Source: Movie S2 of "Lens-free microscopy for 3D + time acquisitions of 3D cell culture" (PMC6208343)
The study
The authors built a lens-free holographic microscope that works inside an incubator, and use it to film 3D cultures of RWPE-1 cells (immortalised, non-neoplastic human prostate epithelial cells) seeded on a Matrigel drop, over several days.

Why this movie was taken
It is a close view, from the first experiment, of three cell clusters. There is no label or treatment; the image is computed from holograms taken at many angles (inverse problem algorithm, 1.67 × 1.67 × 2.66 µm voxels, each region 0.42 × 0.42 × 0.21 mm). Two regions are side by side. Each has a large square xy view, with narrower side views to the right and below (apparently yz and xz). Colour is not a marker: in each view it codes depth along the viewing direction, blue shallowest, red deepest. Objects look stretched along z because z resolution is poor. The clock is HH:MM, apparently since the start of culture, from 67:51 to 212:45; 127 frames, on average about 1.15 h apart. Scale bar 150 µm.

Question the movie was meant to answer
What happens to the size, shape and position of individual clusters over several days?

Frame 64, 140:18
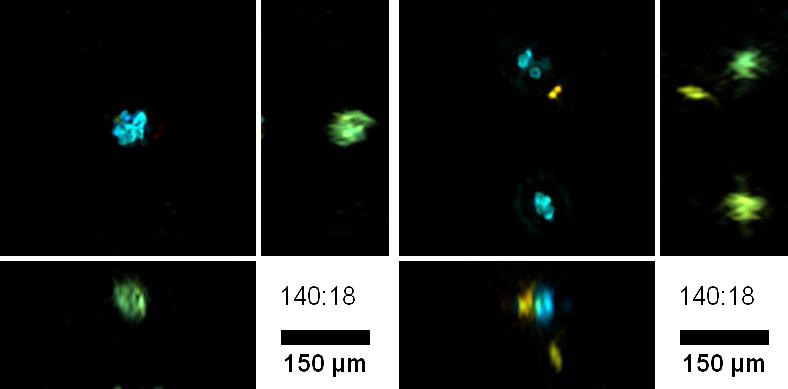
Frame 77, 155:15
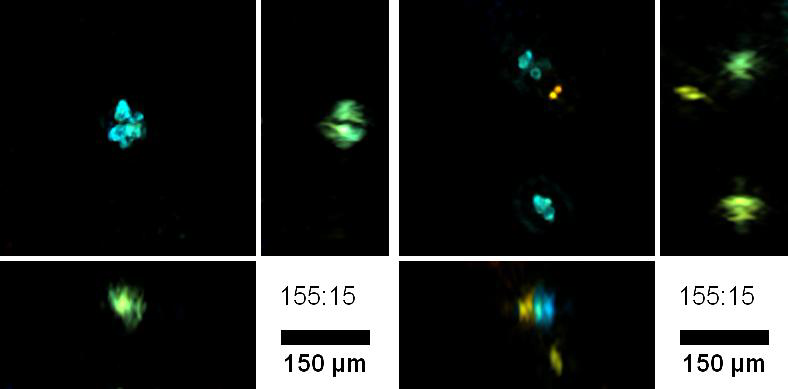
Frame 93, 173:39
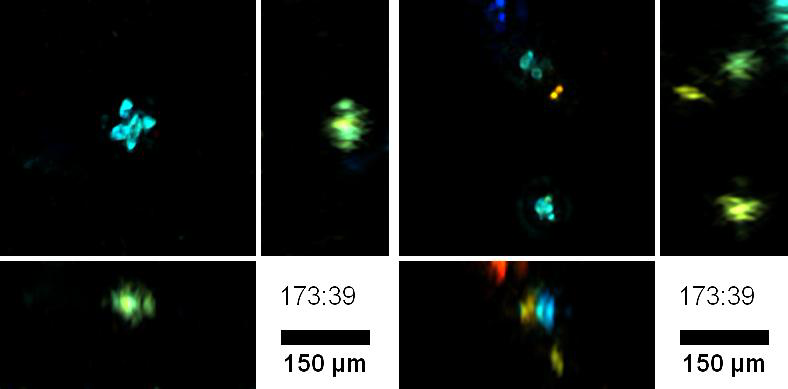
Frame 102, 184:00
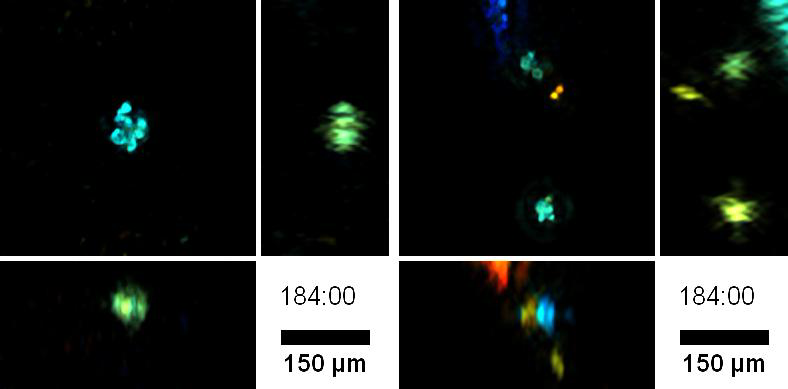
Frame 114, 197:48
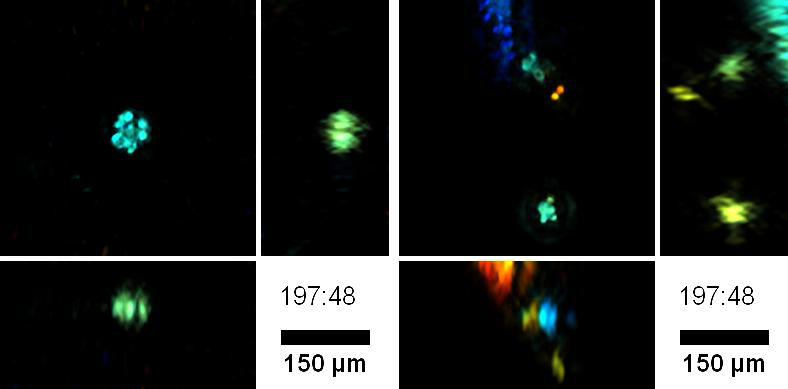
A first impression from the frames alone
A growing cluster suddenly fades, resolves into separate parts, then freezes for about 80 hours. Seen: the two-lobed cluster crowds together by 127:39 and turns faint and patchy at 129:57-131:06. By 132:15-133:24 it has become an oval group and a small ring-edged body, which keep their places to 212:45. The faint halo around it also becomes hard to see. Inference: an abrupt loss of cohesion and scattering followed by complete stillness suggests death or permanent arrest of part of the cluster, not active dispersal. The trigger is unknown, because the distant cluster and the restless cluster stay whole in the same culture.

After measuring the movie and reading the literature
One cell cluster breaks apart and freezes
In one culture, one small cluster of prostate cells that had grown for two days shrank, lost dense signal and came apart within about six hours, leaving a clump, a ring and a faint patch that then kept their places; death of some of its cells is likely but was not tested.

What cannot be said comes first. No death marker was used, frames are over an hour apart, and the event happens once, in one cluster of one culture. Death is inferred.

What is seen is solid. The cluster nearly doubles in projected area over two days, tightens by nearly a fifth at 126:30-127:39, develops dark holes at 129:57-131:06 and by 132:15 is an oval with a bright cap, a ring and a faint patch that the first reader missed. Dense signal falls by about a third around the event while the lower cluster keeps its own. It had begun to fall earlier, and summed signal with faint pixels falls only about 7% in S2 (25% in S5), so 'fading' is partly spreading. S1, made with another algorithm, and S5 show the same change. They share holograms, so this argues against a reconstruction fault but is not a repeat.

The 'freeze' is real but weaker evidence than the first reader thought. Shape correlation over ten frames rises from 0.68-0.87 to 0.95-0.97 after the event. Yet 8 of 63 objects are as still at that time, and 4 of 63, this one included, changed from restless to still. One of those four later changes again; another becomes a lasting ring. None of the other three fragments with a faint patch. Compared with two other deep clusters, this one looked rigid about 50 h sooner by shape correlation, but frame-to-frame change does not separate it from the lower cluster. Stillness therefore cannot stand for death. What sets this cluster apart is the combination of contraction, abrupt loss of dense signal and fragmentation.

I put death of some or all cells at about 60%. Falling phase signal followed by loss of dynamics is published for dying cells, including a prostate epithelial line. The strongest alternative is cells that lost contact and stayed alive but quiet. Active dispersal is unlikely, since the parts do not leave, unlike the moving cells of experiment two. The trigger is unknown.

The paper plots the volume fall as cluster #2 in Fig. 3c, and neither the text read, Fig. 2 nor the movie legend comments on it. What remains is a description of one cluster's breakup behind that curve, under a heading of cluster growth. A permeability dye with frames every few minutes would decide between death and quiet survival.

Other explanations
1. Cells loosen and then stay alive but quiet (about 27%). For: bright oval; S2 summed signal mostly kept; other clusters go still without fragmenting, and one resumes. Against: abrupt dense-signal loss and a decaying faint patch.
2. Active dispersal as in experiment two (about 3%). Against: parts keep within 22-28 µm for 80 h, unlike S8.
3. Reconstruction or display artefact (about 5%). For: weak-scattering reconstruction, compression, shared raw holograms. Against: S1, another algorithm, falls from 7.2 (frame 51) to 5.3 (53), partly rebounds to 6.3 (54), then 4.7 by frame 60, lower cluster 9.0-9.8; parts visible in S1; no whole-field step.
4. Mechanical pull or shared mild disturbance (about 5%). For: surface aggregate and column nearby; cluster #1 also dips near frames 55-60 and recovers. Against: adjacent bilobed body keeps its shape, 0.94 across the event. Could be a trigger.

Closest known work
Nearest, PMC6208343 (source, opened): same cluster, volume fall plotted. Left as new: the breakup into parts, the faint patch and the stillness, in 1 cluster.
PMC6994697 (opened, passages): phase imaging of apoptosis and lytic death, including the prostate line PNT1A; same: steep mass fall, then no further dynamics; differs: drug-treated cells with caspase and PI ground truth, not a gel-embedded cluster.
PMC9047449 (opened, passages): time-lapse phase imaging of apoptosis and necrosis; same: central phase falls; differs: induced, single cells.
PMC9463449 (opened, passages): calls RWPE-1 spheroids largely homogeneous; passages read do not report spontaneous breakup.
PMC8413278 (not opened, abstract only): holography separates apoptosis and necroptosis.
Searches covered titles and abstracts only, so absence of a match is weak evidence.

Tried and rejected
- Ring edge as a death sign: rejected.
- Freeze as specific to this cluster: rejected after counting, 8 of 63 equally still over frames 58-98 and 4 of 63 newly still. Some objects gave undefined values (NaN) when they left their window, so 63 is an upper bound on usable objects.
- My earlier statement that it froze about 80 h before its neighbours: wrong. Two deep clusters compared change more over frames 58-108, a gap of about 50 h, and the frame-to-frame measure does not show that gap.
- Culture-wide shock: no step, but a mild shared disturbance is not excluded.
- First S1 crop showed the wrong cluster; redone.
- S5 part-distance tracking was unstable and is not used.
- Candidate at S5 (447,266) goes on rearranging.

